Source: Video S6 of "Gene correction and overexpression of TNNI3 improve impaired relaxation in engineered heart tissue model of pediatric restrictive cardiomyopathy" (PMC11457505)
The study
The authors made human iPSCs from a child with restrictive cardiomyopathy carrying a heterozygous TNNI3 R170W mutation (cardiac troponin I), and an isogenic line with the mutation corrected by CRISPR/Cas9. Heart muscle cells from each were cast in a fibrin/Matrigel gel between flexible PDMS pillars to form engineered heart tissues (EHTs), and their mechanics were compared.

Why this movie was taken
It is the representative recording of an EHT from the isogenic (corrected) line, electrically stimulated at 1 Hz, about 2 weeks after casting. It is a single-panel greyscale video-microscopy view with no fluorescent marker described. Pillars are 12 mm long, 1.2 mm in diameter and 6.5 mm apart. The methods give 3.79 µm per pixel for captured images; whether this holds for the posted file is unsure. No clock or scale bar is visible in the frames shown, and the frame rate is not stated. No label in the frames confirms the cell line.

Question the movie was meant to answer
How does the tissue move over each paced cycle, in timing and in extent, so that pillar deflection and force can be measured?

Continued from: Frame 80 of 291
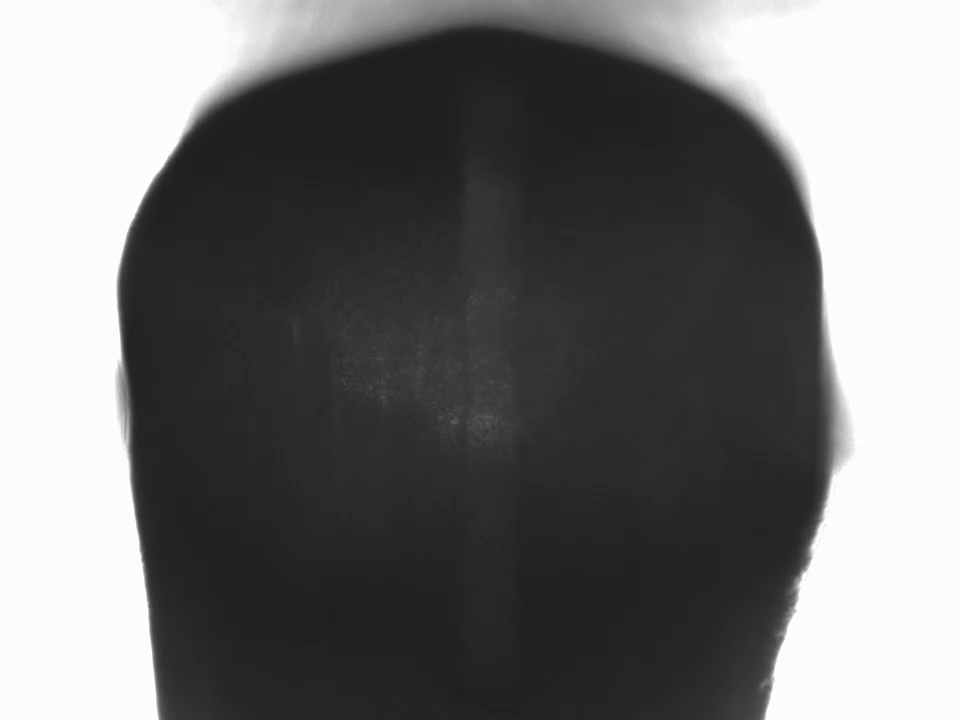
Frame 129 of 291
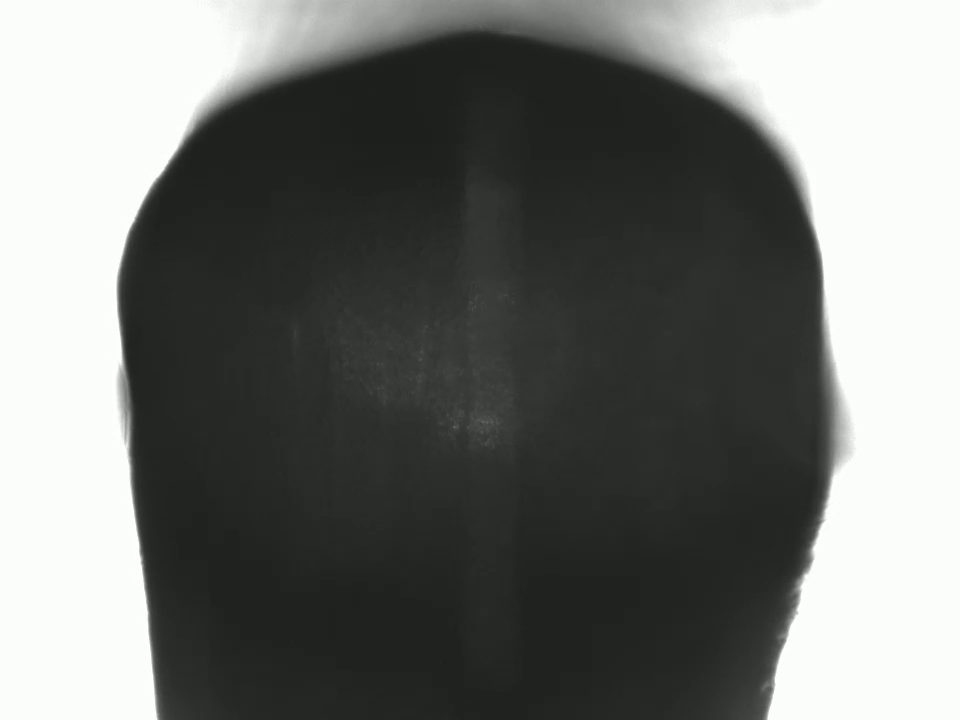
The tissue completes a fourth twitch and is well into relaxing from a fifth, so its mechanical state is unchanged. The fourth contraction starts at about frame 87, peaks near 94 and has lost most of its shortening by frame 100, where the cap is still about a quarter of a stroke short of rest. The cap reaches its frame 80 position by about 113 to 115, so no growing resting tension or slow stretch of the matrix is apparent. The muscle then shortens from about frame 116 to 122, nearly holds through 125, and has returned almost two-thirds of the way by 129. Calcium is presumably leaving troponin C and troponin I re-blocking actin while the pillar re-lengthens the strip.

The cap's inward stroke is still small, a little over two percent of the strip's greatest width, and resembles earlier beats. Similar strokes from a stable baseline argue against fatigue or rising contracture over these few beats.

The third twitch began about 27 frames after the second, the fourth about 32 frames after the third, and the fifth 29 frames after that. The long interval nearly makes up for the short one, so the average stays near 29 to 30 frames. That fits 1 Hz pacing filmed at about 30 frames per second, still an assumption. An early spontaneous beat or uneven frame capture could both explain the shift; repeated images around the early onset and in the rest after it favour capture.

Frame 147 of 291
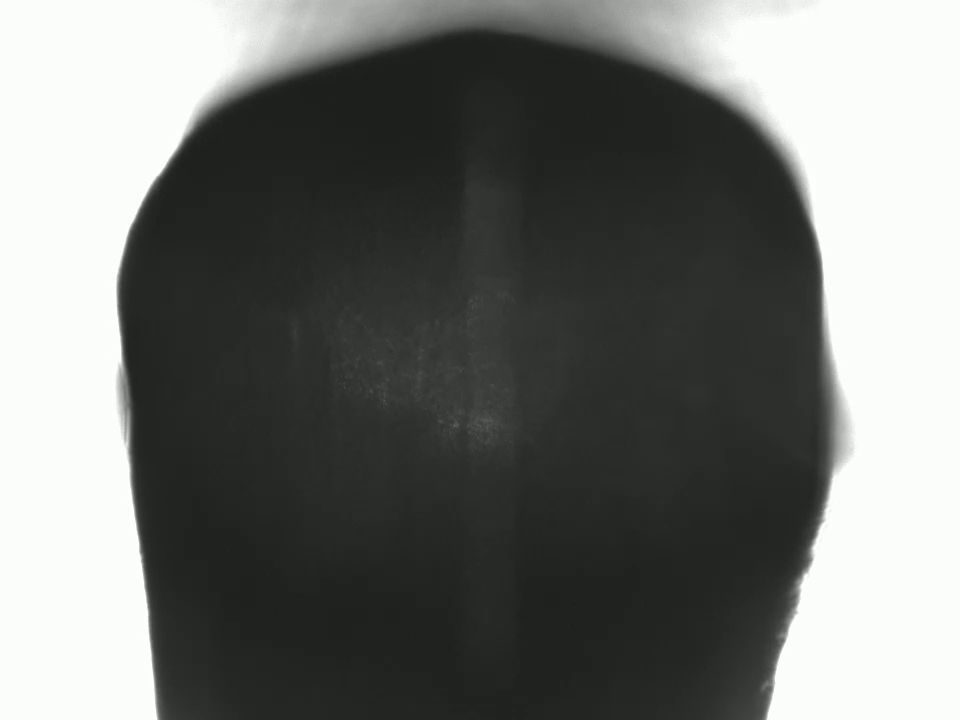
The muscle finishes relaxing from the twitch seen at frame 129, rests, and begins another contraction. The pillar's recoil and tissue elasticity carry the cap most of its remaining way outward by frame 132. A slow tail of about a tenth of the stroke follows, and movement has almost stopped by 138 to 144. The speckled tissue beneath the cap keeps the same course. Calcium is presumably near its diastolic level, with troponin I blocking most of the thin filament.

Return from the near-plateau at frame 125 to near rest by 132 takes about seven frames, much like earlier beats. If filmed at 30 frames per second, that is roughly a quarter of a second. Relaxation is therefore nearly complete well before the next pulse, and its fast part shows no slowing over these beats.

At frame 146 the cap starts inward, and by 147 it has covered about a fifth of a stroke, together with the speckled tissue and with spreading lower flanks. A new twitch has begun, 30 frames after the last onset, presumably as a fresh pacing pulse releases calcium and troponin I's block lifts.

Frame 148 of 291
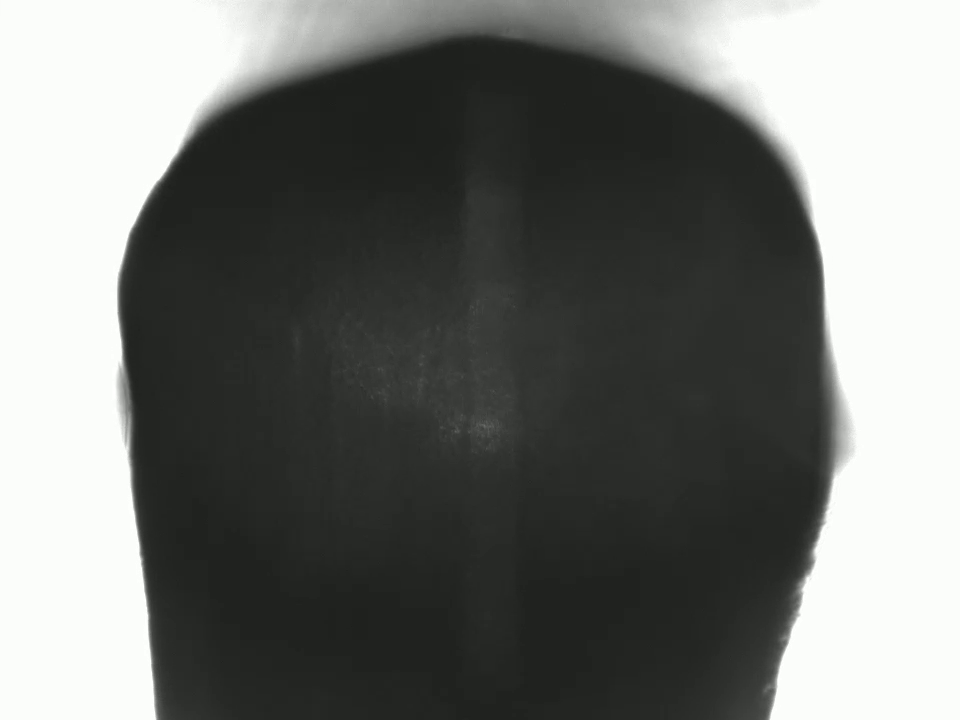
The muscle is contracting more strongly, one frame further into the twitch that had already started. The cap moves inward by roughly one percent of the strip's width, a large share of the small total stroke. With troponin I's block presumably lifting after calcium release, cross-bridges are being recruited together across the tissue, so tension is rising against the pillar at close to its steepest rate.

The speckled tissue beneath the cap moves nearly as far, so the end held around the pillar is carried as a block. The lower flanks follow less along the strip and spread by over half a percent of its width, as in earlier beats.

From the second twitch's onset near frame 28 to this one is about 118 frames, or just under 30 frames per beat if four cycles elapsed. The step itself is about twice the usual one for this phase in earlier beats, so the recording probably skipped an instant here. It should not be read as an unusually fast contraction. Peak shortening is not yet shown.

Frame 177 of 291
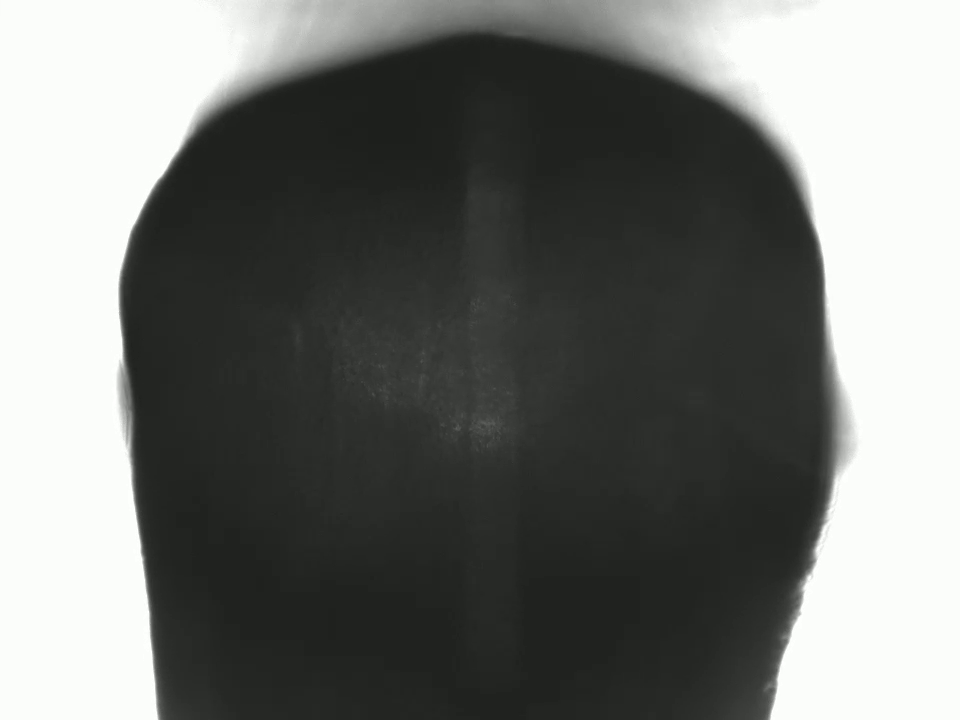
The muscle completes one full beat and starts the next. After frame 148 it keeps shortening, with the cap farther inward at 153. By 158 about three-fifths of the return is done, and by 163 only about a tenth of the stroke remains, which creeps out by 172. Relaxation is again nearly complete well before the next pulse, presumably because calcium clears early enough for troponin I to restore its block while pillar and tissue recoil.

By frame 177 the cap and shoulders have moved inward again, with the speckled tissue beneath the cap moving almost equally, so a new twitch is rising. It began at about frame 175, 29 frames after the previous onset. One directly followed cycle therefore lasts about 29 to 30 frames, fitting one contraction per pulse if filmed near 30 frames per second.

The even pause shows no sign of an extra beat, which would have spanned several of these views. Cells are probably excitable again well before each pulse, though the pacing itself is not visible.

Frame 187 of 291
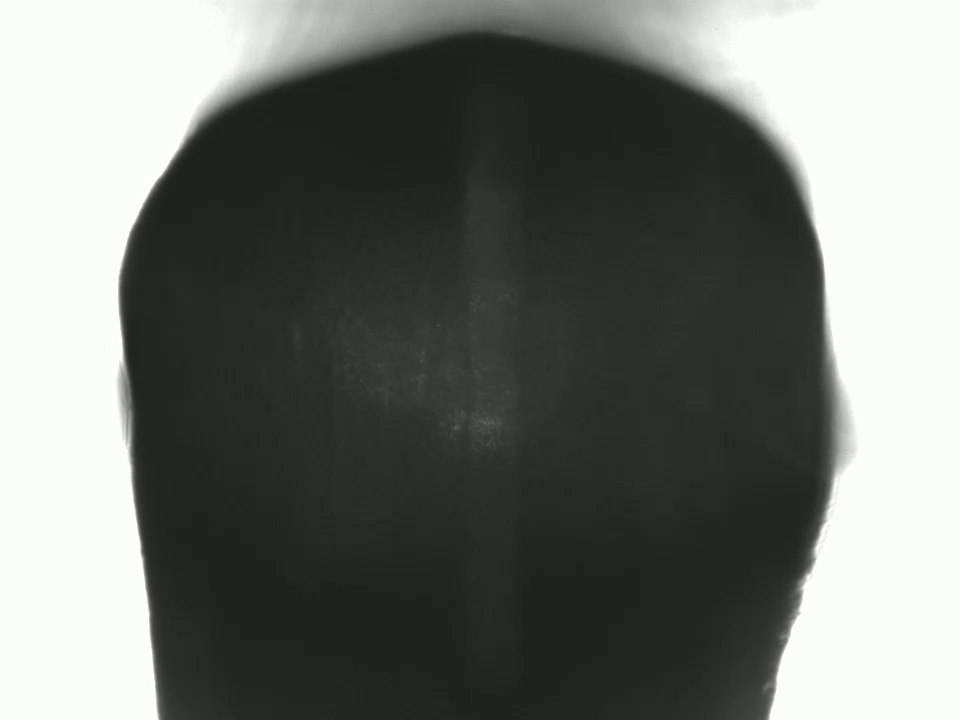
The muscle has passed the peak of this twitch and is partway through relaxing. The cap moves clearly inward from frame 177 to 179, gains about another quarter of the stroke by 181 to 182, barely differs at 184, then moves outward through 185 to 187. The brief near-hold again suggests that active tension and pillar recoil are nearly balanced.

At frame 187 the cap is back almost where it was at frame 177, and the speckled tissue beneath it has also returned. If cap position tracks pillar bending, the pillar feels similar force at both moments, yet the muscle is in opposite phases. At 177 calcium was probably freeing thin filaments and recruiting cross-bridges; now troponin I is presumably re-blocking actin as calcium falls, and cross-bridges are being lost faster than they form.

The turn near frame 184 keeps the roughly 29- to 30-frame rhythm, with no clear change in the twitch's shape. Rest has not yet been shown, so this beat's full relaxation time remains open.

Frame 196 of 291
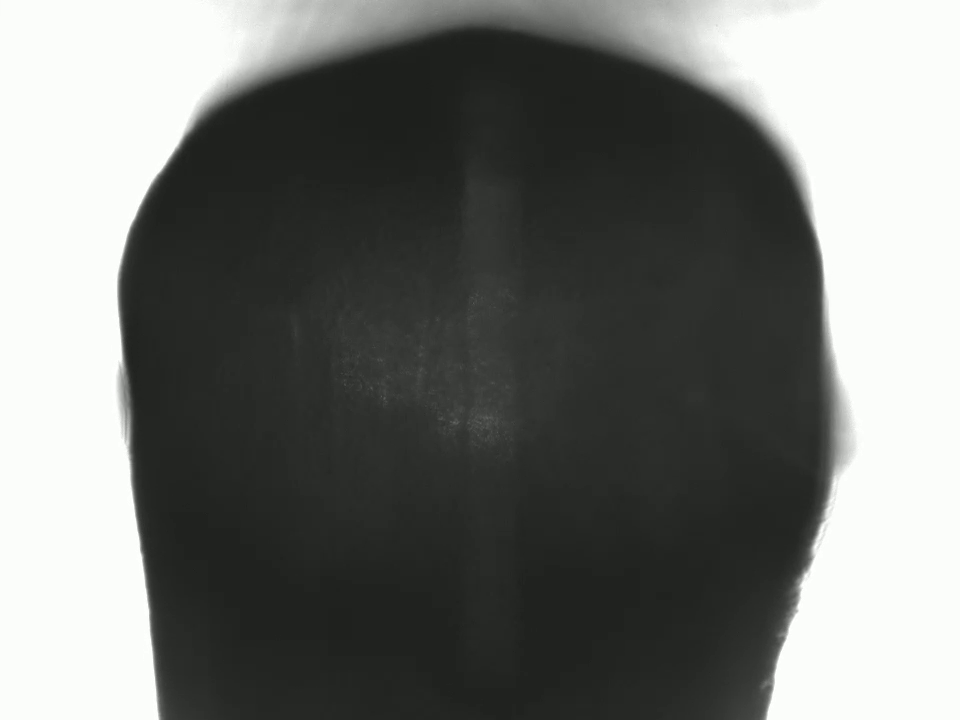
The muscle nearly finishes relaxing and enters another rest, completing the return that was still open at frame 187. The cap moves outward by a little under one percent of the strip's width, most of it by about frame 191. It then creeps out slowly through 196, with a small part of the stroke still to go. The speckled tissue beneath the cap follows nearly as far, and the lower flanks draw in by about half a percent of the strip's width.

From the turn near frame 184, the fast part of re-lengthening therefore takes about seven to eight frames, roughly a quarter of a second if filmed at 30 frames per second, as in earlier beats. Troponin I has presumably re-blocked most of the thin filament. In rat heart muscle, stretch during relaxation speeds cross-bridge detachment (PMC10911597), so the pillar's recoil may help end the twitch as well as reset the strip.

A small slow tail follows, and passive tissue drag and the last cross-bridges would look alike in it. With the same rhythm, the next onset should fall near frame 205.

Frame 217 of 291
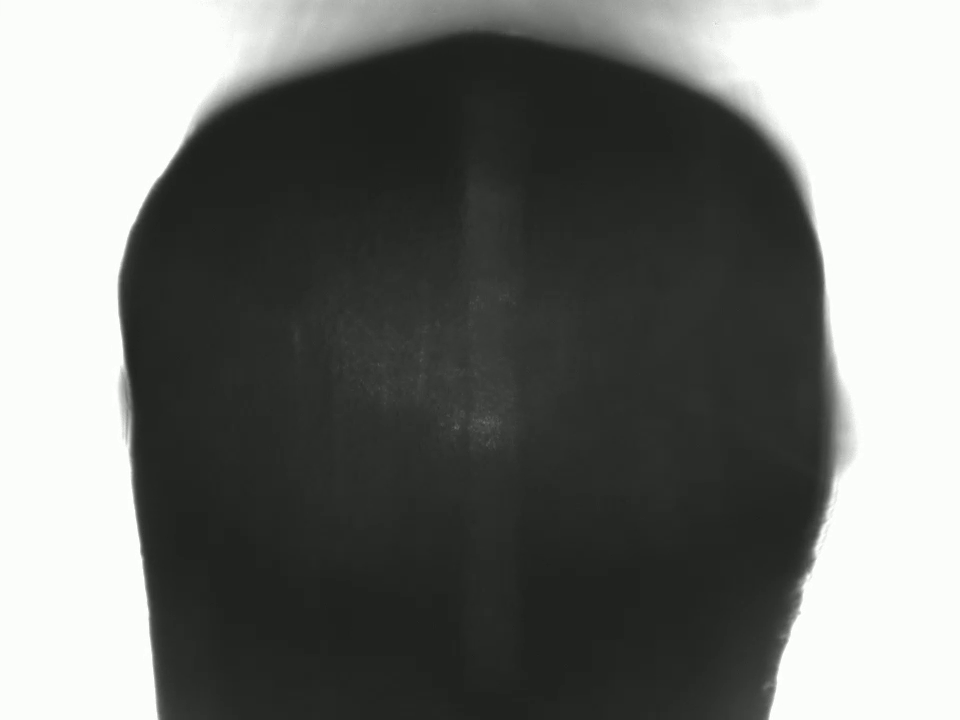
The muscle completes another contraction and is about three-fifths of the way through relaxing, so its mechanical state is unchanged. The cap finishes its slow creep and rests through frame 203, has started inward by 204, close to the predicted 205, and is near peak shortening at 210 to 213. By 217 it has made about three-fifths of its return. Calcium is presumably leaving troponin C, letting troponin I re-block actin while the pillar re-lengthens the strip.

The lower flanks spread at peak and draw in again by 217, consistent with muscle thickening as it shortens, though tilt could still contribute.

At 217 the cap is as far short of rest as at 187, 30 frames earlier, so both twitch timing and unloading repeat closely. The full stroke is about 2.4 percent of the strip's greatest width, roughly 65 µm if the published pixel scale holds. Converting that to force needs the pillar's stiffness and its true deflection, which cap motion only approximates.

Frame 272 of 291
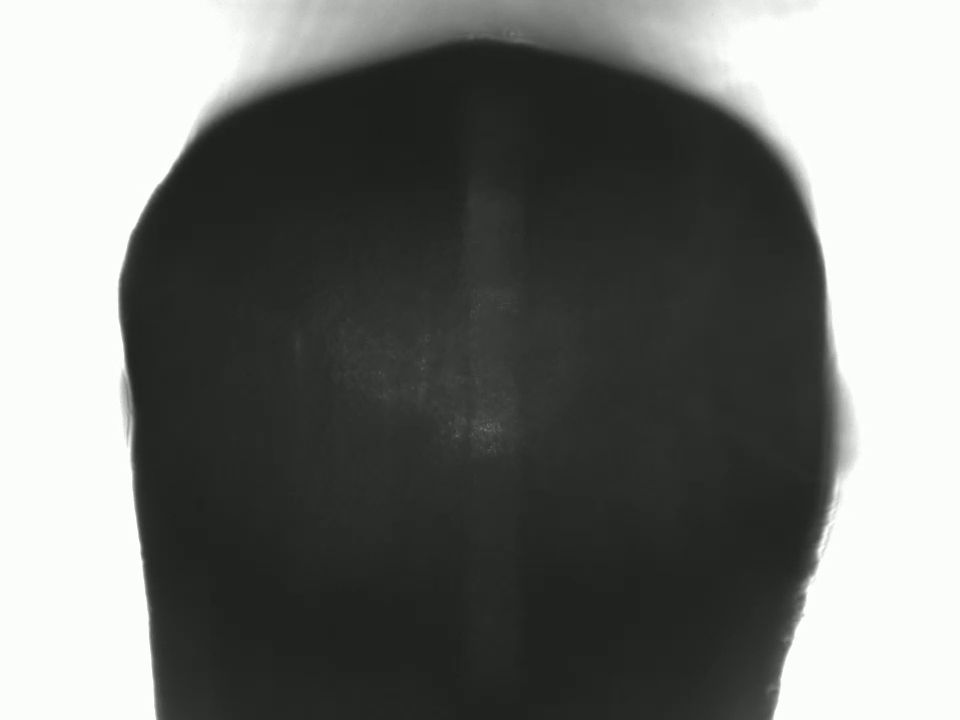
The muscle finishes one twitch, completes another, and has contracted again, so it is now just past the peak of the next. At frame 243 the cap is close to full shortening but already easing back. It recoils most of the way by 247, is about a tenth of the stroke from rest by 250, and creeps the remainder by 261. It has begun turning inward by 265, moves fastest into 268, reaches its peak near 270 and has eased back slightly by 272. A fresh rise in calcium had lifted troponin I's block, presumably, and active tension is now just giving way to pillar recoil.

The cap at 272 matches its position at 243, 29 frames earlier, and returns to a steady rest between them. Shortening and re-lengthening therefore both repeat, with no visible fatigue or contracture. The fast part of relaxation still takes about seven frames.

Against frame 217, the lower flanks are wider by nearly one percent of the strip, again favouring thickening as the strip shortens, while the speckled tissue beneath the cap has moved in almost as far as the cap itself.

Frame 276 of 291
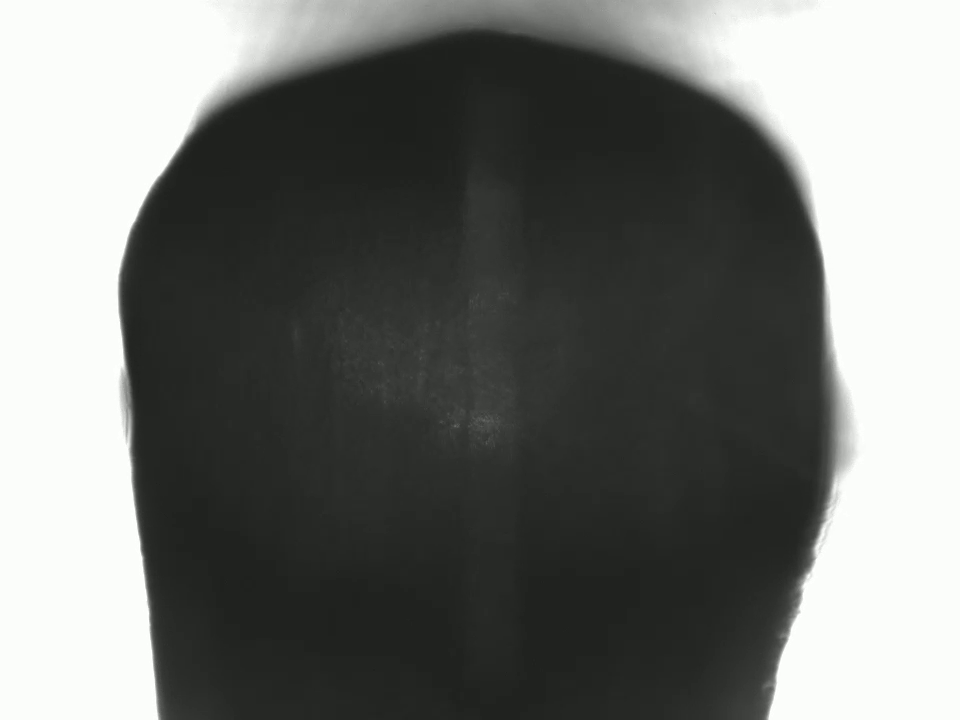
The muscle is relaxing from the twitch that peaked shortly before frame 272, and the pillar has already pulled back about two-thirds of the stroke by frame 276. The cap moves outward by about one and a half percent of the strip's width in four frames, a little more in the first two than in the last two. Active tension therefore falls quickly, presumably because calcium is leaving troponin C and troponin I is re-blocking actin while attached cross-bridges let go.

The speckled tissue beneath the cap returns almost as far, so the end around the pillar recoils as a block and little lengthening occurs within it. The lower flanks, which move far less along the strip, draw in, one much more than the other and by more than sliding of the taper would give. This supports thinning on relaxation. Part of the asymmetry comes from the whole end swaying slightly sideways as it recoils, and a slight tilt is still possible.

The previous beat recoiled similarly between frames 243 and 247, so early unloading is repeatable. Full rest is not yet shown.

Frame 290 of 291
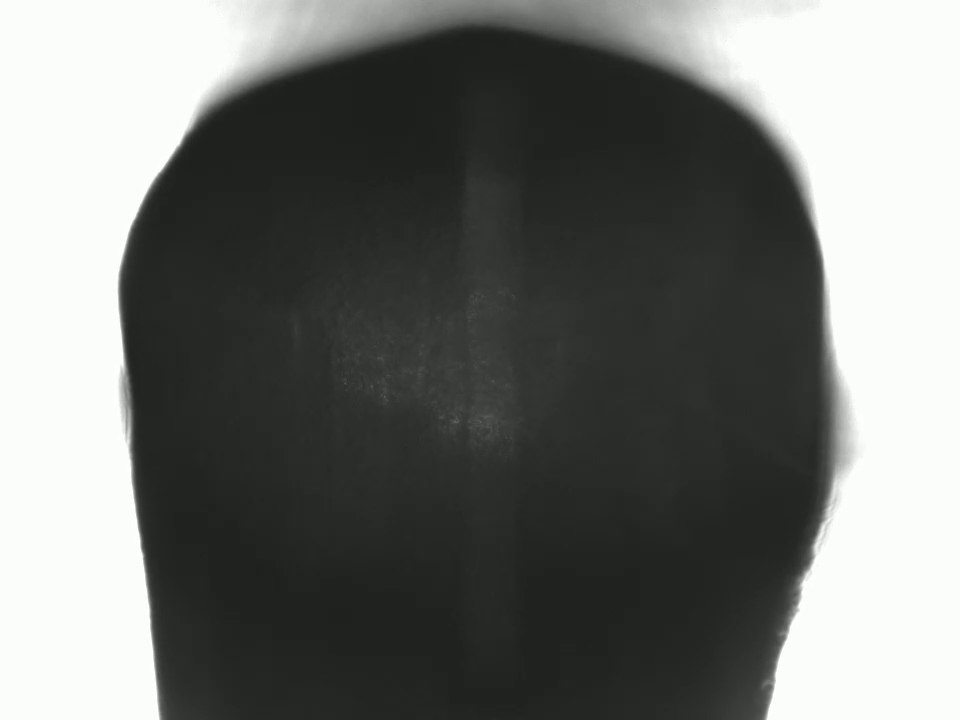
The muscle finishes relaxing from its last visible twitch, then comes to rest. The cap moves outward by about 0.7 percent of the strip's width after frame 276, mostly in the first four frames, and then creeps with the speckled tissue beneath it, nearly stopping before 290. The fast recoil leaves only this slow final part of re-lengthening, where the last active cross-bridges and the viscoelastic drag of cells and matrix would look alike.

No inward turn has begun by 290. With the previous onset between frames 263 and 264 and a cycle of 29 to 30 frames, the next is due around 293, so this pause fits the pacing rather than a missed beat.

In the beats followed, shortening takes about seven frames and the fast return about seven to eight, leaving roughly a third to a little under half of the cycle close to resting length. The last tenth of the stroke is recovered slowly within that pause. This tissue therefore comes back to a repeatable resting position before each new pulse, presumably because calcium clears in time for troponin I to restore its block. Whether correcting R170W made this possible needs the mutant tissue, and resting tension remains unmeasured.

